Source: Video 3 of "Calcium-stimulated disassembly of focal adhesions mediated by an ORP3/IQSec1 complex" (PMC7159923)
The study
The authors work with cultured human cells, mainly the metastatic breast cancer line MDA-MB-231, and study how focal adhesions (integrin-based attachments to the matrix) turn over during cell migration, and whether calcium entry, Arf GTPases and lipid transfer proteins play a part.

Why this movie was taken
To look at the calcium-entry machinery and focal adhesions together in one live cell. Green is GFP-STIM1, an endoplasmic reticulum protein that, when ER calcium is depleted, moves to sites of contact with the plasma membrane and opens Orai1 calcium channels there. Red is DsRed-paxillin, which labels focal adhesions. The cell is probably MDA-MB-231 on fibronectin-coated glass; the caption does not name the line, and no drug or knockdown is stated. Spinning disc confocal. Three panels show the same field: left merge ("All"), middle green only, right red only (both "Mono"). One frame every 15 s for 30 min as stated; the file seems to hold slightly more distinct frames than that, and no clock is printed. Scale bar 2.5 µm according to the caption.

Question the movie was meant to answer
Where is the STIM1 signal relative to the paxillin-labelled adhesions, and how do both change over time?

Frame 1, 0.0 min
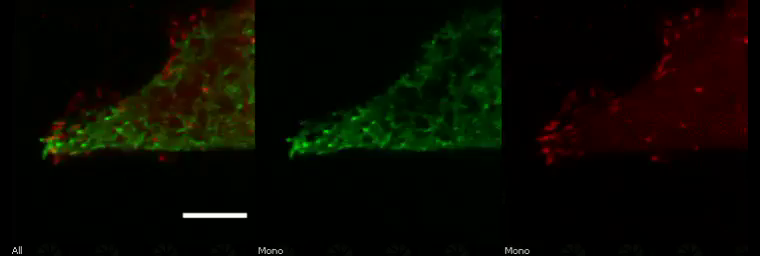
The cell is gripping its substrate mainly at a tapered tip and along the concave edge behind it, and its ER reaches almost to the tip. Each focal adhesion is a cluster of integrins tied to actin through adaptor proteins. Paxillin marks these plaques, while its unbound pool gives the diffuse signal through the cell body. To migrate, a cell must build adhesions and also dismantle them, and in other work local calcium promotes dismantling, for example through the protease calpain.

STIM1 is one possible source of that local control. It senses calcium inside the ER; when the store falls, it oligomerises and collects where ER meets plasma membrane, opening Orai1. Here GFP-STIM1 forms a network through the cell body, with brighter spots concentrated toward the tip. These may be ER–plasma membrane contacts, but dense or overlapping ER in a narrow protrusion would look similar, and neither channel measures calcium.

At the tip, STIM1 spots lie among the paxillin plaques with slight overlap, whereas several adhesions along the margins sit beyond the visible ER. The movie can test whether STIM1 arrives before adhesions shrink. One frame cannot show whether this tip is advancing or a retracting tail.

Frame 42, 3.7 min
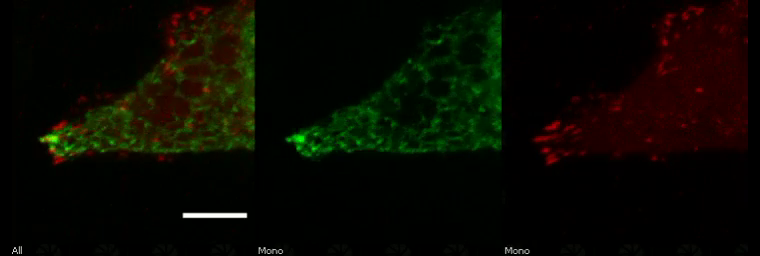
The cell keeps its tip anchored and strengthens its grip there, while ER carrying STIM1 moves among the adhesions. The foremost paxillin plaques are already streaks; they lengthen little but gain roughly a fifth to a third of their paxillin after the first minute, and the outermost reach slightly farther out. This fits plaque growth under actomyosin load, and the tip is not retracting so far. Most plaques under the cell body and along the concave edge stay in place, while the edge beside them begins to fill the bay.

The ER remodels much faster, its tubules rearranging between frames. Wide meshes lie behind the tip by about 2 min; the heavily compressed opening frames cannot show whether they are new. Diffuse paxillin fills them, so they are probably cytoplasm rather than vacuoles. STIM1 first concentrates at the tip's straight-side corner, spreads by 3.1 min, then forms a dense patch over the central foremost adhesion. That could be a new ER–plasma membrane contact or simply bunched ER. No tip adhesion loss has followed: the straight-side tip plaque, overlapped by STIM1 from the start, brightens instead.

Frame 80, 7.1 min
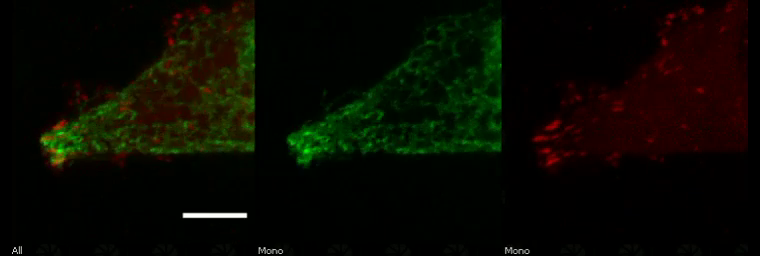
The cell spreads along the concave side while its ER keeps probing the adhesion-rich tip. The bay between the tip and the neighbouring protrusion fills in, and from about 6 min faint paxillin widens beside the tip, probably a thin lamella. As the edge moves past them, the older plaques farther along the concave edge lose about 40% of their paxillin. Paxillin in the cell body hardly changes and the tip plaques persist, so this is probably real turnover; STIM1 there rises little.

At the tip, dense STIM1 patches are short-lived. The patch over the central plaque has spread out by 4.2 min; STIM1 concentrates again at the straight-side corner around 5.9 min, over a plaque still gaining paxillin, then fills much of the tip as an irregular network. Such shifting favours mobile ER repeatedly entering a crowded protrusion, though brief membrane contacts remain possible.

From about 5 min, a thin STIM1-bearing tubule also extends beyond the main ER on the concave side, among marginal adhesions that earlier lay outside the visible ER. It probably travels along microtubules or on their growing ends, where STIM1–EB1 binding can extend ER tubules (PMC7090928) without implying store depletion.

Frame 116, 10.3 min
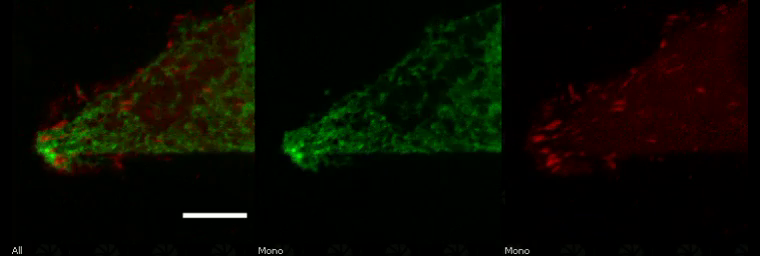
The cell spreads around its tip and builds new adhesions on both flanks. Faint paxillin widens into a margin beyond the ER, probably a thin lamella, and by 10.3 min the foremost plaques and ER front sit slightly farther out. On the concave side, paxillin spots join into an L-shaped plaque by about 10 min. On the straight side, a cluster just behind the tip roughly doubles its paxillin, and a plaque group under the cell behind the tip also roughly doubles by 9.4 min before easing a little. This makes a retracting tail less likely at this stage.

The STIM1 tubule reached the concave side before the L-shaped plaque matured. It is then lost from view, leaving an isolated STIM1 spot on that plaque's outer arm from about 9.2 min, perhaps a tethered ER end. Here ER contact accompanies assembly rather than loss.

STIM1-bearing ER now occupies the tip throughout, although its arrangement keeps changing: it loops around a gap at 8.7 min, packs into a rounded mass at 9.8 min, then is densest around the straight-side tip plaque. That plaque stays bright beneath it, so STIM1 proximity alone does not predict disassembly here.

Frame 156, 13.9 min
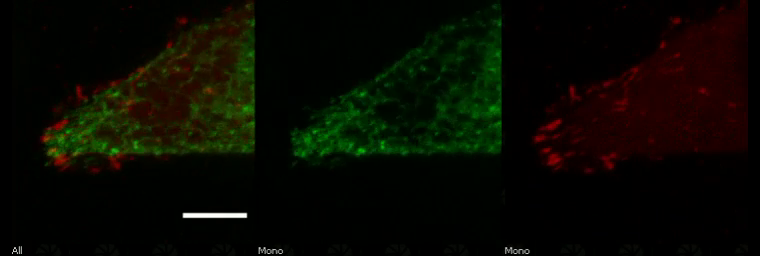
The ER loosens its hold on the tip while the adhesions there persist and those on the flanks keep growing. The straight-side cluster nearly doubles its paxillin, the L-shaped plaque gains about a third, and new paxillin streaks line the concave side, whose bay has filled so that the edge is almost straight. A STIM1 spot stays at the foot of the L-shaped plaque as it grows.

The dense STIM1 patch at the tip disperses after 11.5 min. By 12.8 min STIM1 lies in short, finger-like strands pointing toward the tip; around 13.6–13.8 min one thin strand briefly reaches well beyond the straight-side corner, perhaps a tubule probing or left tethered. By 13.9 min the ER front has drawn back slightly, and STIM1 is spottier along the straight edge, which could reflect small membrane contacts or tubules seen end-on.

The foremost plaques also sit slightly farther back, so the extension I noted at 10.3 min was not sustained. They stay bright while the faint paxillin around them recedes, so the thin margin is probably withdrawing under contractile pull. Behind the tip, the plaque group fades late, under the same STIM1 network as persistent plaques, so proximity still does not predict loss.

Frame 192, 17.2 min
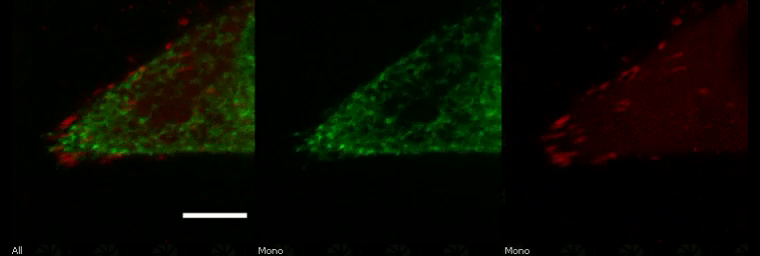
The tip is now mostly retracting, and its adhesions respond in different ways. The two large foremost paxillin plaques stay bright but shift inward, mainly after 16 min, consistent with sliding under actomyosin tension, while smaller ones at the very front dim. On the concave side, the L-shaped plaque fades from about 14.5 min while its last part slides inward, and it is gone by 17.2 min; neighbouring plaques persist, so this looks like real disassembly rather than refocusing or bleaching. On the straight side, the cluster stops growing at about 14.5 min, loses roughly half its paxillin and draws in against the cell edge as a streak.

A STIM1 spot remains at the foot of the L-shaped plaque until about 15 min, as fading begins, then merges with the ER edge while the plaque continues to shrink. Over the straight-side cluster, STIM1 overlap instead rises as paxillin falls. Local calcium entry could contribute, but a plaque drawn under the ER would gain overlap too, and falling traction could explain both losses. Thin STIM1 strands reach past the foremost plaques at 16.6 and 17.2 min, probably ER tubules probing or left in retraction fibres.

This weakens my 10.3 min view that a retracting tail was unlikely.

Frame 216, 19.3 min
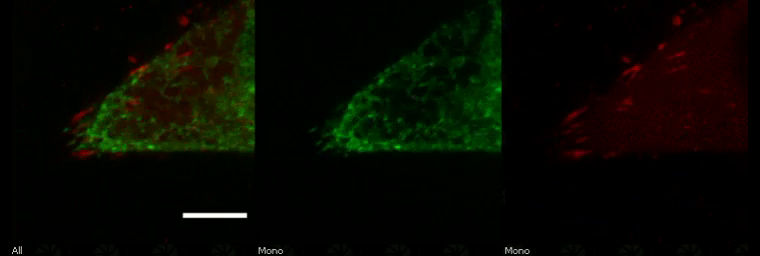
The tip is now clearly retracting, and its adhesions are both sliding and losing paxillin. The concave-side tip plaque and smaller ones slide inward as thin, nearly parallel streaks, consistent with contractile pull on plaques that still grip, but the large one loses about half its signal. The straight-side tip plaque also loses about half, across the interval. The straight-side cluster behind it shrinks to a faint remnant, and a concave-edge plaque behind the tip fades by about 19 min.

Not all adhesion is being lost: farther back on the concave side, a faint paxillin spot beyond the ER brightens from about 17.6 min, probably a new adhesion, and the edge plaque beside it holds. The loss is therefore selective, centred on the withdrawing tip, rather than a general focus loss.

STIM1-bearing strands reach farthest beyond the main ER at 17.9–18.2 min, running between the plaques, then shorten to fragments by 19.3 min. They are probably tubules held in narrow membrane extensions as the ER withdraws into a rim behind the adhesions. STIM1 overlaps the vanishing straight-side cluster most at about 17–18 min, which permits local calcium entry. Yet the persistent concave-edge plaque overlaps STIM1 as much, so proximity alone still does not predict loss.

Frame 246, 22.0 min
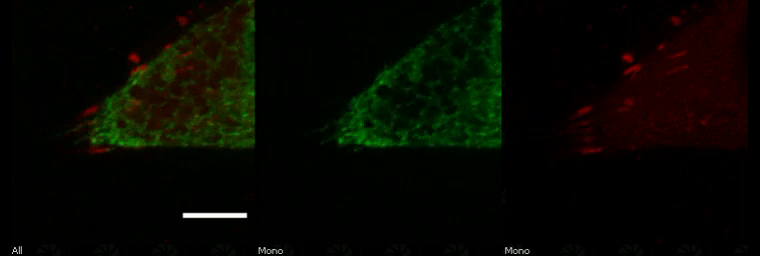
The tip keeps retracting, and the ER and surviving adhesions move inward with it. The large foremost plaques shift about half a micron toward the cell body by the caption's scale, which probably understates distances because isolated STIM1 spots would then be only about 0.16 µm wide. The concave-side one becomes shorter and more compact and the straight-side one stays elongated; both roughly hold their paxillin, while those between thin to faint streaks. They are probably sliding under contractile pull. The straight-side remnant behind them is lost early, completing that cluster's disappearance.

Farther back on the concave side, the new paxillin spot roughly triples in signal while staying almost in place, so the cell assembles one adhesion as it withdraws from others. It grows beyond the visible ER, with almost no STIM1 signal beside it.

STIM1-bearing ER packs into a rim behind the tip plaques, while faint strands reach outward between them from about 20.7 min. As the tip withdraws past them, retraction fibres holding trapped ER become the likelier explanation, although active probing remains possible. A bright STIM1 streak at the inner end of the straight-side plaque around 21.5 min mostly disperses by 22.0 min, and the plaque survives so far.

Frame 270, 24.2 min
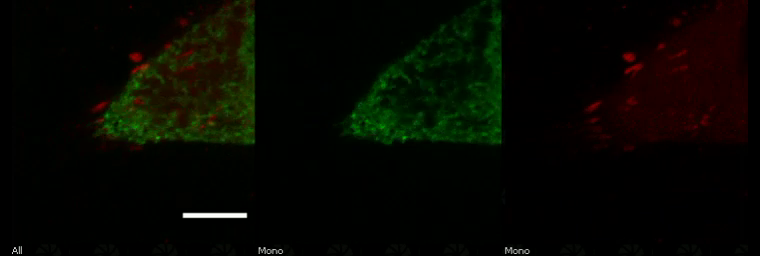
The tip loses one of its main anchors and withdraws further. The straight-side tip plaque, still a long streak at 23.1 min though already fainter, dims abruptly by about 23.4 min and leaves only faint remnants closer to the cell by 24.2 min. The small plaques between weaken too, while the concave-side tip plaque stays bright and shifts inward by about a third of a micron at the stated scale. The straight edge also draws in, as expected if that corner has lost its hold. Meanwhile the new concave-side plaque farther back keeps gaining paxillin.

STIM1 strands and a bright spot lie between the tip plaques around 22.2–22.7 min, about a minute before the loss. STIM1 on and around the straight-side plaque is much weaker, however, than in the first 10 min, when that plaque grew beneath it. Brief local calcium entry remains possible, but the order does not favour it over rising load on fewer anchors.

The outer STIM1 strands largely retract after 23.1 min, and the ER becomes clumpier at the tip. Paxillin spots grow clearer farther back near the straight edge, perhaps new adhesions, though a small focus change could contribute.

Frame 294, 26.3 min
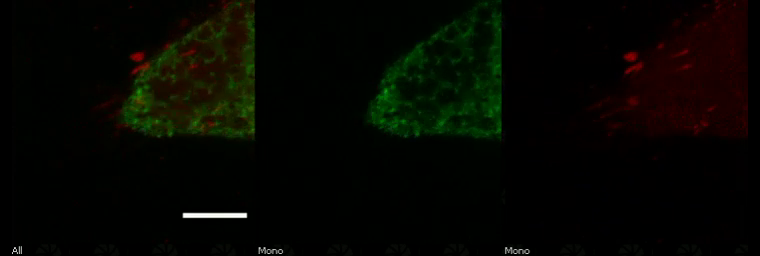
The tip loses its last large foremost anchor and then pulls in quickly. The concave-side tip plaque stays bright until about 24.9 min, dims at 25.2 min and thins to faint streaks by 26.3 min. The ER front barely moves at first, then withdraws by about a micron at the stated scale, mostly after 25.2 min, and its pointed outline becomes blunt. That order suggests the plaque was bearing load and its weakening let contractility draw the tip inward. Faint paxillin streaks now lie ahead of the ER, probably adhesion remnants in retraction fibres or thin trailing membrane.

Short STIM1 strands reach out beside the smaller neighbouring plaque at 24.5–25.2 min, but almost no STIM1 lies on or immediately around the large plaque as it dims, far less than when it was stable early in the movie. Overload after the straight-side plaque failed therefore fits more readily than STIM1 contact on the plaque itself, although calcium could spread from nearby ER.

The two bright concave-edge plaques hold: the outer, beyond visible ER, still gains paxillin, and the inner persists with STIM1 across it. They are probably becoming the main anchors near the tip. Farther back, paxillin spots near the straight edge persist, favouring real adhesions over a focus change.

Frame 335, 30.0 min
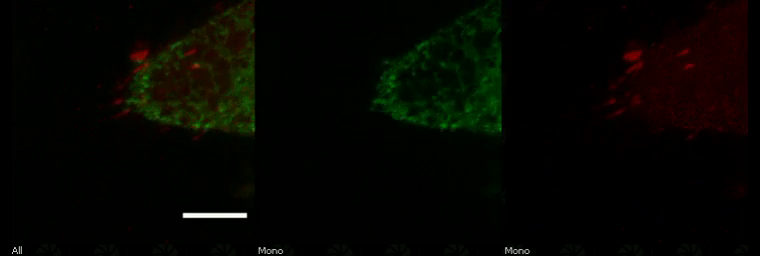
The tip stops its fast withdrawal and settles onto a smaller set of adhesions. The ER front rounds up by 27.6 min and then barely retreats, while the straight edge keeps drawing in toward the cell axis. The two concave-edge paxillin plaques now diverge: the outer broadens and stays bright, with faint paxillin spreading around it at the end, while the inner loses about 40% of its signal without a clear rise in STIM1. The outer is therefore the better candidate for the main anchor there. At the tip, compact, brighter streaks replace the faint outer ones just ahead of the ER by 30.0 min, probably surviving adhesions re-strengthening under load or new ones assembling.

From about 27 min a thin STIM1-bearing strand reaches among these streaks, then shortens by 29.4 min into a small ER point. The streaks beside it brighten rather than vanish. The inner spots near the straight edge mostly fade, as does a small plaque farther back along the concave edge, so adhesion loss is not confined to the tip.

Overall, STIM1 repeatedly visits adhesions, but many grow or survive beneath it and the main tip plaques failed with little on them. The movie permits local calcium-driven disassembly without proving it.

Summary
The cell grips its substrate through paxillin-marked adhesions at a tapered tip and along its edges, while STIM1-bearing ER threads between them, rearranging between frames. For about 10 min the tip holds and spreads: the concave bay fills in, tip plaques gain paxillin, and new adhesions assemble on both flanks, including an L-shaped plaque and a straight-side cluster. Meanwhile an older cluster farther along the concave edge loses most of its signal. From about 13 min the ER front and foremost plaques draw back, and the tip is clearly retracting by 19 min. The L-shaped plaque is gone by 17.2 min and the straight-side cluster by about 20 min. The two main tip plaques lose about half their paxillin as they slide, then fail in turn, at about 23.4 and 25.2 min, and the tip pulls in faster. A new concave-side plaque appears at about 17.6 min and grows until the end. By 30.0 min the tip is blunt, with its ER front about 3.5 µm behind its 10.3 min position by the stated scale; that scale makes isolated STIM1 spots only about 0.16 µm wide, so distances are probably underestimates.

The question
Partly. STIM1 lies among and just behind the tip adhesions, sometimes over them, while several marginal plaques sit beyond visible ER. Both signals move inward as the tip retracts. STIM1 overlap with the main tip plaques is greatest in the first 12 min, while they grow or persist, and weakest when they fail (23.4 and 25.2 min). A STIM1 spot sits on the L-shaped plaque as it assembles and at its foot until fading begins (9.2–15 min). Only the straight-side cluster clearly gains STIM1 overlap as it shrinks (15–18 min), and being drawn under the ER could explain that. The movie shows repeated proximity, during assembly as well as loss, but not store depletion, calcium entry or causation. Microtubules, which ER tubules can follow, are another candidate: in other work, their targeting to an adhesion and withdrawal makes it slide and disassemble (PMC11217342).

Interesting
1. The main tip anchors failed in sequence, before the fastest withdrawal, with little STIM1 on either. Load passed to the survivor may have overloaded it. Sure of the order, unsure of the cause. Traction-force imaging, or laser-cutting one adhesion while tracking its neighbour, would test this.

2. STIM1 strands lingered ahead of the withdrawing ER, notably at 17–20 min. ER tubules may be tethered to plasma membrane, riding microtubules or trapped in retraction fibres. Fairly sure of the strands, unsure of the tether. Membrane, microtubule and general ER markers, with a STIM1 mutant unable to bind EB1, would separate these.

3. The new concave-side plaque grew for about 12 min with almost no STIM1 beside it, while its neighbour persisted under STIM1 and then dimmed. Low ER contact might favour growth, or that plaque may simply sit on a loaded part of the edge. Low confidence. Measuring plaque growth and loss against ER contact at matched distances from the edge, with a membrane-targeted calcium sensor and Orai1 block, would test it.

